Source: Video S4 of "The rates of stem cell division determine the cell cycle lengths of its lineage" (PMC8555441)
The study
The authors estimate cell-cycle lengths of germline stem cells and their transit-amplifying progeny in the adult Drosophila testis, combining cell counts in fixed tissue with measured M-phase durations.

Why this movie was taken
It belongs to the live recordings used to time M-phase in the control reporter background. Testes from 4-day-old nosGal4vp16>UAS-histone-RFP; Jupiter-GFP flies were dissected and imaged ex vivo by confocal microscopy. Red: histone-RFP, nuclei of germline cells. Green: Jupiter-GFP, microtubules, including spindles. Single panel. The asterisk marks the hub (stem cell niche); arrowheads indicate separated centrosomes; a yellow circle marks a nucleus whose size is used to judge the end of telophase. Stated imaging interval 5-6 min; the printed clock runs 00:00 to 00:57, apparently h:min. Scale bar 10 µm.

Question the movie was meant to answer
When does M-phase begin and end in spermatogonial cells at this stage, and how long does it last?

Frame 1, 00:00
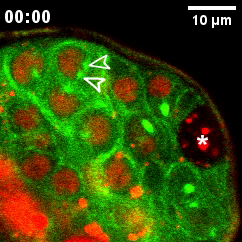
At the tip of the testis, germline stem cells surround the somatic hub (asterisk). Each stem cell division normally renews the stem cell and yields a gonialblast, which two somatic cyst cells enclose. The gonialblast's progeny divide four times with incomplete cytokinesis, and their shared cytoplasm, linked by ring canals and the fusome, keeps a cyst's divisions nearly synchronous. Histone-RFP, driven by nanos in the early germline, reports chromatin, and Jupiter-GFP reports microtubules, so together they can time M-phase from centrosome separation to the regrowth of daughter nuclei after telophase.

A spermatogonial cyst a few cell diameters from the hub may be entering mitosis. In the marked cell, two Jupiter-rich centrosomes have separated but lie only about 2-2.5 µm apart on one side of the nucleus, each nucleating microtubules. Neighbouring cells carry similar foci, and two nuclei are indented beside them, probably where the growing asters press on the envelope. Histone-RFP still fills rounded nuclei with no distinct chromosomes and no spindle. By the centrosome criterion this is early prophase, but late G2 is not excluded, since male germline stem cells already have two separate centrosomes in interphase [PMC4391501]. Three cells are visible, and the study's companion recordings of single, two-cell and larger (more than four-cell) divisions make a four-cell cyst likely, although one optical section cannot settle it. Nearer the hub, compact Jupiter-dense rods between germ cells are probably midbody microtubules left from earlier divisions.

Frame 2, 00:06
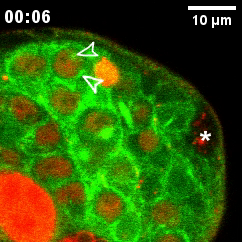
The marked spermatogonium is moving its centrosomes apart around the nucleus, the step that sets up the poles of a bipolar spindle. The arrowheads now sit about 4-5 µm apart, against roughly 2-2.5 µm between the foci before, and span close to a quarter of the nuclear circumference. In other fly cells, kinesin-5 sliding antiparallel microtubules and dynein pulling at the nuclear envelope or cortex drive this separation, and probably do here.

Histone-RFP still fills a rounded nucleus without distinct chromosomes, and Jupiter shows no spindle, so the cell remains in prophase with its envelope probably closed. Its two nearest neighbours look the same, consistent with a synchronous cyst, although their centrosomes are less clear and the earlier indentations have faded.

In a neighbouring group of germ cells, a nucleus is deeply indented by a much larger Jupiter-rich aster, with a second bright aster nearby. These cells may be further along the same path. The focal plane has shifted, since the hub and many surrounding nuclei look different, so newly prominent histone-RFP-bright bodies and altered rods near the hub cannot be read as events.

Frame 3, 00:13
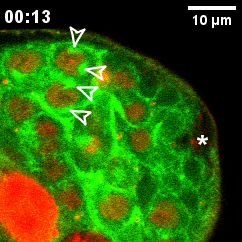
The cyst is progressing through prophase, and the spindle poles are now forming in at least two cells. In the second marked spermatogonium, the centrosomes sit about 5-6 µm apart on nearly opposite sides of the nucleus. The first cell's pair remains about 4-5 µm apart, so its separation has hardly advanced in this plane. The Jupiter foci are larger and brighter, which suggests that maturing centrosomes are recruiting more γ-tubulin and nucleating denser asters, although focus may contribute. Nuclei are again notched beside the asters, so the earlier apparent fading was probably a focal effect.

Histone-RFP still fills each marked nucleus with only faint clumps, perhaps early condensation, and Jupiter remains outside it. The envelopes therefore probably still keep microtubules from the chromosomes. A third nucleus also has a Jupiter focus at its edge, supporting near-synchrony.

The neighbouring group with the large asters is ahead. One cell there now shows bright, compact histone-RFP against a broad Jupiter mass, as expected when chromosomes have condensed and microtubules are reaching them. It is probably in prometaphase or metaphase and belongs to a separate cyst with its own timing.

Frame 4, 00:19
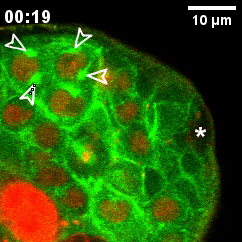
The cyst is still in prophase, and a third spermatogonium now clearly has separated centrosomes. Its two Jupiter-rich asters sit about 5.5 µm apart, where only one focus was evident before, which strengthens the case for near-synchrony. The first cell's pair has widened only slightly, to about 5 µm, or roughly a third of the way around the nucleus. Separation is therefore slow and incomplete here: the first cell has spent at least 19 minutes with split centrosomes and no spindle.

In the second cell, a broad aster lies in a deepening nuclear notch, probably because microtubules press on or pull the envelope; its other pole is no longer distinct in this plane. Histone-RFP still fills all three nuclei and Jupiter stays outside, so the envelopes have probably not broken down.

The neighbouring cyst is now in metaphase. In its clearest cell, compact histone-RFP lies across a Jupiter-rich spindle about 6 µm long and 2.5 µm wide, and the cytoplasm around it has lost much of its Jupiter as microtubules gather into the spindle. Two cysts a few cell diameters apart therefore sit at different mitotic stages, as expected if cytoplasmic sharing synchronizes cells only within a cyst.

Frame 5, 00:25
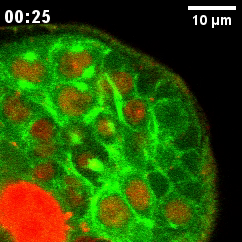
The marked cyst is well into prophase, with its spindle poles better placed but its spindles still unassembled. In the third spermatogonium, Jupiter-rich asters about 6 µm apart now sit on opposite sides of the nucleus and indent it from both, giving it a waisted outline. The first cell's pair remains about 5-6 µm apart. The second has an aster in its notch, and a Jupiter patch about 6 µm away across the nucleus may be its other pole. The asters have become more compact and stand out more sharply, probably as centrosomes mature and mitotic kinases make other microtubules more dynamic. Histone-RFP still fills all three nuclei and Jupiter stays outside, so the envelopes have probably not broken down.

The neighbouring cyst has passed from metaphase to telophase since the last frame. Where the spindle was, rounded histone-RFP masses about 3.5 µm across now sit beside dense Jupiter bundles, in cytoplasm still poor in Jupiter. These are probably new daughter nuclei next to their central spindles; at least three bundles are visible, so several cells are leaving mitosis together. Anaphase itself fell between frames.

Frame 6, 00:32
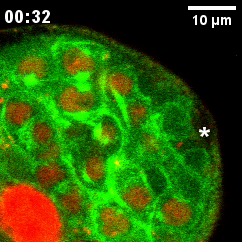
The marked cyst is still in prophase: at least 32 minutes after centrosomes first appeared split, no marked cell has a spindle. Pole positioning does look more complete. In the second spermatogonium, the notch aster now faces a broad Jupiter band across the nucleus, about 6 µm away. The first keeps one strong aster, and a weaker Jupiter patch on the far side may be its partner; if so, that pair has become nearly opposite. The third shows only one aster, its other pole probably out of focus.

Histone-RFP in the first nucleus is more uneven, perhaps condensing, but all three nuclei remain filled and largely exclude Jupiter, so their envelopes probably still hold.

In the neighbouring cyst, two daughter nuclei are re-forming. They measure about 4.0 and 4.6 µm across, against about 3.5 µm for the telophase masses, and their histone-RFP is dimmer or more even. The Jupiter crescent hugging one and the small patch beside the other are probably remnants of central spindles. Refocusing prevents pairing each nucleus with one seen before, but the group as a whole is leaving mitosis while the marked cyst has yet to assemble a spindle.

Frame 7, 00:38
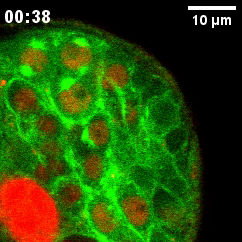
The cyst has largely finished positioning its spindle poles and is at the edge of spindle assembly. In the first spermatogonium, Jupiter-rich asters lie about 6 µm apart on opposite sides of the nucleus, which supports reading the earlier weak patch as its second pole. The third cell again shows both asters, also about 6 µm apart and nearly opposite, so its missing pole was probably just out of focus. The second has one strong aster at the nuclear edge; the facing Jupiter band has faded, perhaps because the plane or nucleus has shifted.

All three nuclei remain rounded, histone-filled and free of spindles, with dark unfilled pockets in the first two that may be nucleoli beside condensing chromatin. Jupiter exclusion is weakening, however: nuclear signal has risen from about 0.65 to about 0.85-0.9 of cytoplasmic signal in all three, while most sharply focused neighbours show no such rise. Much of the change is cytoplasmic dimming, so microtubules may be disassembling in the cytoplasm, or the envelopes may be becoming permeable; blur from other planes could contribute.

In the neighbouring cyst, daughter nuclei are now evenly filled and about 4-4.6 µm across. A bright Jupiter crescent persists beside one, probably a lasting central-spindle remnant.

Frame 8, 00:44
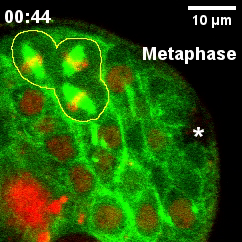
The three spermatogonia have crossed from prophase to metaphase together within about 6 minutes, in the first cell after at least 38 minutes with split centrosomes. Each now has a bipolar, Jupiter-rich spindle about 7-9 µm long, with histone-RFP gathered across its middle. Microtubule capture and chromosome congression must both have fallen between frames, and the envelopes must have opened then or just before. Some histone-RFP extends beyond the spindle's sides, probably chromosome arms lying outside the microtubule bundle. Jupiter has faded from the surrounding cytoplasm, as expected if interphase microtubules disassemble and tubulin is redeployed to the spindle.

This near-simultaneous switch strongly supports one cyst. Cdk1-cyclin B activity spreading through ring canals could trigger it, though that is not shown here. The three spindles point in different directions, so timing is shared but a common axis is not.

In the neighbouring cyst, rounded, histone-filled nuclei keep rod-like Jupiter remnants beside them, consistent with daughters of its earlier division. That cyst is past mitosis while this one is at its midpoint, so mitotic timing is set cyst by cyst.

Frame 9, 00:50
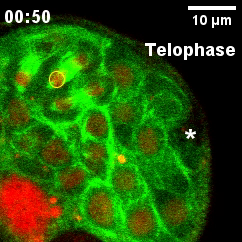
The cyst has passed through anaphase since the last frame and is now in telophase. Cohesin cleavage and chromosome separation went unseen, so everything from the last prophase view to telophase fits within about 12 minutes, against at least 38 in prophase. Two spermatogonia each show paired daughter histone-RFP masses, about 5.7 and 7 µm apart. The other shows one clear mass, its sister probably out of plane.

Jupiter now concentrates between the daughters, where bundled antiparallel microtubules probably form the central spindle. Small Jupiter patches on the outer side of some masses probably mark the old poles. The midzones are still broad, about 4-5 µm across, and no furrow is clear. The circled daughter is rounded and only about 3.3 µm across, so its envelope is probably reforming but nuclear regrowth is incomplete.

Two division axes differ markedly from their metaphase orientation, leaving all three more nearly parallel; spindle rotation, cyst movement or refocusing could explain this.

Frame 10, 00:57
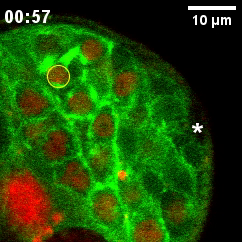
The cyst is leaving mitosis: its daughter nuclei have re-expanded while their central spindles narrow. The circled nucleus has grown from about 3.3 to 4.8 µm across, roughly a threefold volume increase if spherical, and now approaches the size of neighbouring non-mitotic nuclei. Its probable sister has also grown, from about 3 to 4.2 µm. Histone-RFP is dimmer in the circled nucleus and spread through all the daughter nuclei in view. Chromatin is therefore decondensing, probably as the resealed envelopes import protein.

The circled daughter and its sister now lie about 9 µm apart, up from 5.7 µm. The broad Jupiter-rich midzone between them has become a bar about 2.3 µm wide, against about 4 µm before, and the other midzones have also shrunk. Constricting furrows probably squeeze these bundles, but membranes and ring canals are unlabelled, so incomplete cytokinesis cannot be confirmed.

By the nuclear-size criterion, telophase ends by about 00:57. Since centrosomes were already separate at 00:00, M-phase by this definition lasts nearly an hour, mostly prophase; its true start may be earlier.

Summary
Spermatogonia in a cyst descend from one gonialblast. Ring canals and the fusome join their cytoplasm, which lets them divide nearly together. Here one marked cyst near the testis tip passed through mitosis, with three cells followed in most frames, and a neighbouring cyst divided about 25 minutes ahead of it.

In the marked cyst, centrosomes were already split in the first cell at 00:00, were clearly apart in a second by 00:13 and a third by 00:19, and lay on opposite sides of at least two nuclei by 00:38. Histone-RFP filled the nuclei throughout. Jupiter was excluded at first, but by 00:38 that exclusion had weakened in all three cells. By 00:44 all three had bipolar spindles with chromosomes gathered midway, so spindle assembly and congression took about 6 minutes or less. By 00:50 anaphase had passed unseen and Jupiter lay between the daughters. By 00:57 the circled nucleus had re-expanded from 3.3 to 4.8 µm and midzones had narrowed, probably as furrows constricted.

The neighbouring cyst had compact chromosomes by 00:13, a metaphase spindle at 00:19, telophase by 00:25 and larger, regrowing nuclei by 00:32. Shared timing within each cyst, but not between them, fits a common trigger inside the cyst, perhaps Cdk1 activity spreading through ring canals, which the movie does not test.

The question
The movie answers partly. If M-phase runs from centrosome separation to recovery of daughter nuclear size, it began at or before 00:00, ended between 00:50 and 00:57, and lasted about 57 minutes. This is close to a minimum, because separation itself was not captured. The end rests mainly on one circled nucleus, with no later frame to show that growth had stopped.

The later limits are tighter. Spindles assembled between 00:38 and 00:44, so spindle assembly to telophase end took about 6-19 minutes, and at least 38 minutes were prophase by this definition. The neighbouring cyst gives a rougher 12-26 minutes for chromosome condensation to nuclear regrowth, which overlaps. Three cells are clear. The companion recordings follow a stem cell, another single cell, two cells and more than four cells, so a four-cell cyst with one cell out of plane is likely here, although the section alone does not exclude eight.

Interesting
1. The centrosomes stayed split for at least 38 minutes with little visible chromosome condensation. In the companion recordings, centrosomes were likewise marked as split about 40-70 minutes before metaphase, so the delay is general rather than peculiar to this cyst. Part of this "prophase" may be late G2, since male germline stem cells have two separate centrosomes in interphase [PMC4391501], and that would change the M-phase estimate. I am confident of the delay but unsure of its cause. Imaging from before separation with a Cyclin B reporter and a nuclear-import marker, plus phospho-histone H3 staining, would place mitotic entry.

2. Asters repeatedly notched the nuclei, waisting one at 00:25, and Jupiter exclusion weakened before any spindle was seen. Microtubules or dynein may deform the envelope and open it locally. In female fly germline stem cells, mitotic centrosomes insert into cup-like structures in a permeable but intact envelope [PMC11586520], so a partly closed mitosis is worth considering here. I am fairly sure of the notches, though focus affects their depth, and less sure of permeability, because cytoplasmic dimming accounts for much of the change. A lamin or nuclear-pore marker, with a nuclear-import reporter and brief microtubule depolymerization, would test this.

3. Two cysts a few cell diameters apart divided about 25 minutes out of step, while cells within each stayed together. Chance timing of independent cysts would explain this, and so would a local signal that set one off later. I am fairly confident of the second division, though refocusing prevented following its individual cells. Imaging whole cysts in full depth, with the fusome or ring canals marked and then disrupted, would test whether cytoplasmic sharing sets the boundary of synchrony.

